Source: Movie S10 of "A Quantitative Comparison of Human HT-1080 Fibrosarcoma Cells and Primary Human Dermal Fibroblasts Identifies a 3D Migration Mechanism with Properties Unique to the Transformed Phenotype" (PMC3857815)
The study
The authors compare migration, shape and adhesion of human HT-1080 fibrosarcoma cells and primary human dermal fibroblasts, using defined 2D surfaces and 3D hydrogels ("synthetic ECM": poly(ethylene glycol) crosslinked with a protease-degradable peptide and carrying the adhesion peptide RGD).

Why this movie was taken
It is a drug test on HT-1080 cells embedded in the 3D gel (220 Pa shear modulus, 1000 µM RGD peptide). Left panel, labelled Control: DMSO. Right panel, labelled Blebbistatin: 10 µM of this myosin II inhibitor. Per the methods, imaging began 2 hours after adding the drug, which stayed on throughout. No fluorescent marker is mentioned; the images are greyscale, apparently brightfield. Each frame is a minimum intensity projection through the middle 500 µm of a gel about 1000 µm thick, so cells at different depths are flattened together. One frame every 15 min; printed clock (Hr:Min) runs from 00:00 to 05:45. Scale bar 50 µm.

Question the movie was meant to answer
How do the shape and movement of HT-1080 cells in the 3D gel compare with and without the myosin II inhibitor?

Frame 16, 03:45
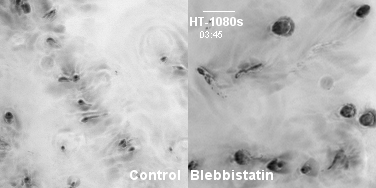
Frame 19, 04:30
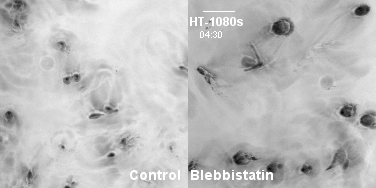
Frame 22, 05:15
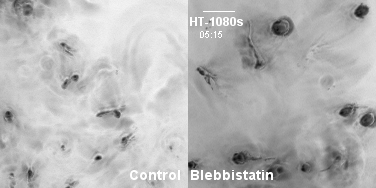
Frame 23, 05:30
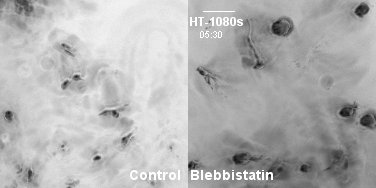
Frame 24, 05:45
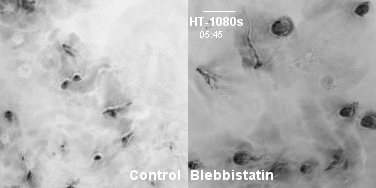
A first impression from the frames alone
One control body splits into two linked lobes, gathers into one mass, then splits again. Seen: a single rounded body (03:00) becomes angular, puts out an arm that swells (03:30), and forms two similar lobes (03:45-04:30). One lobe turns ragged (04:45), a single comma-shaped mass appears (05:00), and two lobes reopen (05:15) and round up by 05:45. The same cell was an arch at 00:00 and round at 00:45. Established: dividing HT-1080 cells round up and cleave, so a fused phase is unusual for completed division. Inference: one cell may shuttle its contents between two pockets or paths in the gel without choosing one. Failed cytokinesis, bridged daughters or two cells overlapping in depth remain possible.

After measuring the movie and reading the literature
One tumour cell alternates between one and two lobes
In an untreated gel, one dark tumour-cell body stays in place for almost six hours and looks two-lobed, single, two-lobed, single and two-lobed again; this is probably the swelling and pulling back of a side arm that the authors already describe, but two cells meeting cannot be ruled out.

What cannot be settled comes first. There is no nuclear label, no membrane marker and no depth stack, so whether this is one cell or two is untested. One test of the link could be run, and it was mixed. A dark neck joins the lobes in five of nine two-lobe frames; at the four frames of greatest separation the gap is as bright as or brighter than its sides.

The shapes themselves are real. The cell is round at 03:00, puts out a thin arm at 03:30, has two similar lobes from 03:45 to 04:30, is one comma-shaped mass at 05:00 and two lobes again from 05:15. The profile through both sites goes from two peaks to one and back. The movie also opens with this cell two-lobed, closing by 00:30. That makes three two-lobe episodes in one cell, out of about eight control cells that can be followed by eye.

The opening episode weighs against a plain division, which would explain only one splitting. In the single division opened for comparison, a compact cleft pair lasts about 50 minutes and the daughters do not rejoin; here a thin arm comes first and then swells. Yet HT-1080 cells in collagen mostly divide while elongated, and the lobe sizes fit halving just as well as sharing. Overlap also deserves more weight than I first gave it. In the same panel two cells meet and look like one body by the end, and Movie S1 has a similar contact. Summed darkness falls by about 40 per cent between the two-lobe and merged states, so volume cannot be claimed to be conserved.

I still favour one cell extending and withdrawing a bulbous arm, at about even odds. The authors describe that behaviour: Figure S11 and Movie S19 show a swollen protrusion on a narrow neck pulled back into the body, and fixed cells have the nucleus in one lobe. They liken the neck to a cytokinetic bridge. Figure 4I, which refers to this movie, plots only ROCK inhibition, and Figure 3 plots migration; neither shows this cell.

What is left as new is repetition in one cell that stays put. No repeat was found in five other movies, though two were too crowded to score. The reader's idea of contents shuttled between two pockets cannot be judged: the right site is never empty, and contents are not visible. Neutrophils at forks, non-migrating cells with rhythmic contraction and cancer cells on two-square patterns are related cases. With one cell and a known kind of protrusion, this is a modest observation. Nuclear and membrane labels at one-minute intervals would decide it.

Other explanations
1) Division at frames 13-16, daughters touching at 21 and parting again: about 25%. For: round at 13, near-equal lobes of about 0.63 of the earlier area, dark neck at 16 and later a gap; HT-1080s in 3D collagen divide while elongated in >75% of cases (PMC4872764), so no compact pair is needed. Against: frame 1 is already two-lobed; in the one division opened for comparison (S3) a compact cleft pair persists from 00:39 to about 01:29 and the daughters do not rejoin. Caution: the cleft in S3 itself is hard to see at one frame (frame 6).
2) Two separate cells in contact or overlapping in depth: about 18%. For: 500 um projection; same panel frames 16-24, a round and an elongated cell meet and look like one mass; S1 frames 18-24, a small body joins a neighbour; no dark neck at greatest separation. Against: compact body through frames 3-13 (77-109 px); merged area at frame 21 (78 px) is below the lobe sum (89-104), whereas the S1 pair stayed at 138-158 px against about 124 before contact. Weak, because focus alters area.
3) Failed cytokinesis with two nuclei: about 4%. Untested.
4) Nearly detached anucleate fragment that rejoins: about 3%. In S17 the fragment parts for good.

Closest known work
Nearest: PMC3857815 (source, opened) - same cells and gel, bulb on a neck drawn back into the body; one cycle in a migrating cell. What is left as new is repetition in one cell that stays put.
PMC10150694 (opened, passages): neutrophil fronts split between two channels, compete, one retracts; imposed fork.
PMC9395190 (opened, passages): front and back contraction cycles of about 6-8 min, in non-migrating cells too, and oscillating cytoplasts; no two-lobe cycle in the passages read.
PMC12392504 (opened, passages): modelling of MDA-MB-231 cells hopping between two adhesive squares joined by a bridge; 2D, whole cell crosses.
PMC4872764 (opened, passages): HT-1080 elongated division in 3D collagen; supports the division rival.
PMC7265309 (not opened, listing only): local retraction of competing protrusions in dendritic cells.
Searches on rejoining daughters and reversible lobing gave no direct match.

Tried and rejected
Drift, repeated frames and late darkening as causes. Lobe area as a test of one versus two cells: does not discriminate. Summed darkness as a proxy for conserved volume: not conserved, so not used as support. Neck profile as proof of a link: mixed (5 of 9). S1 and S15 as repeat counts: cells too crowded. Blebbistatin panel as negative control: cells there mostly do not protrude, so absence says little. My earlier wording 'one peak throughout frames 3-13, 77-99 px' was corrected: frame 6 is elongated and the range is 77-109 px.

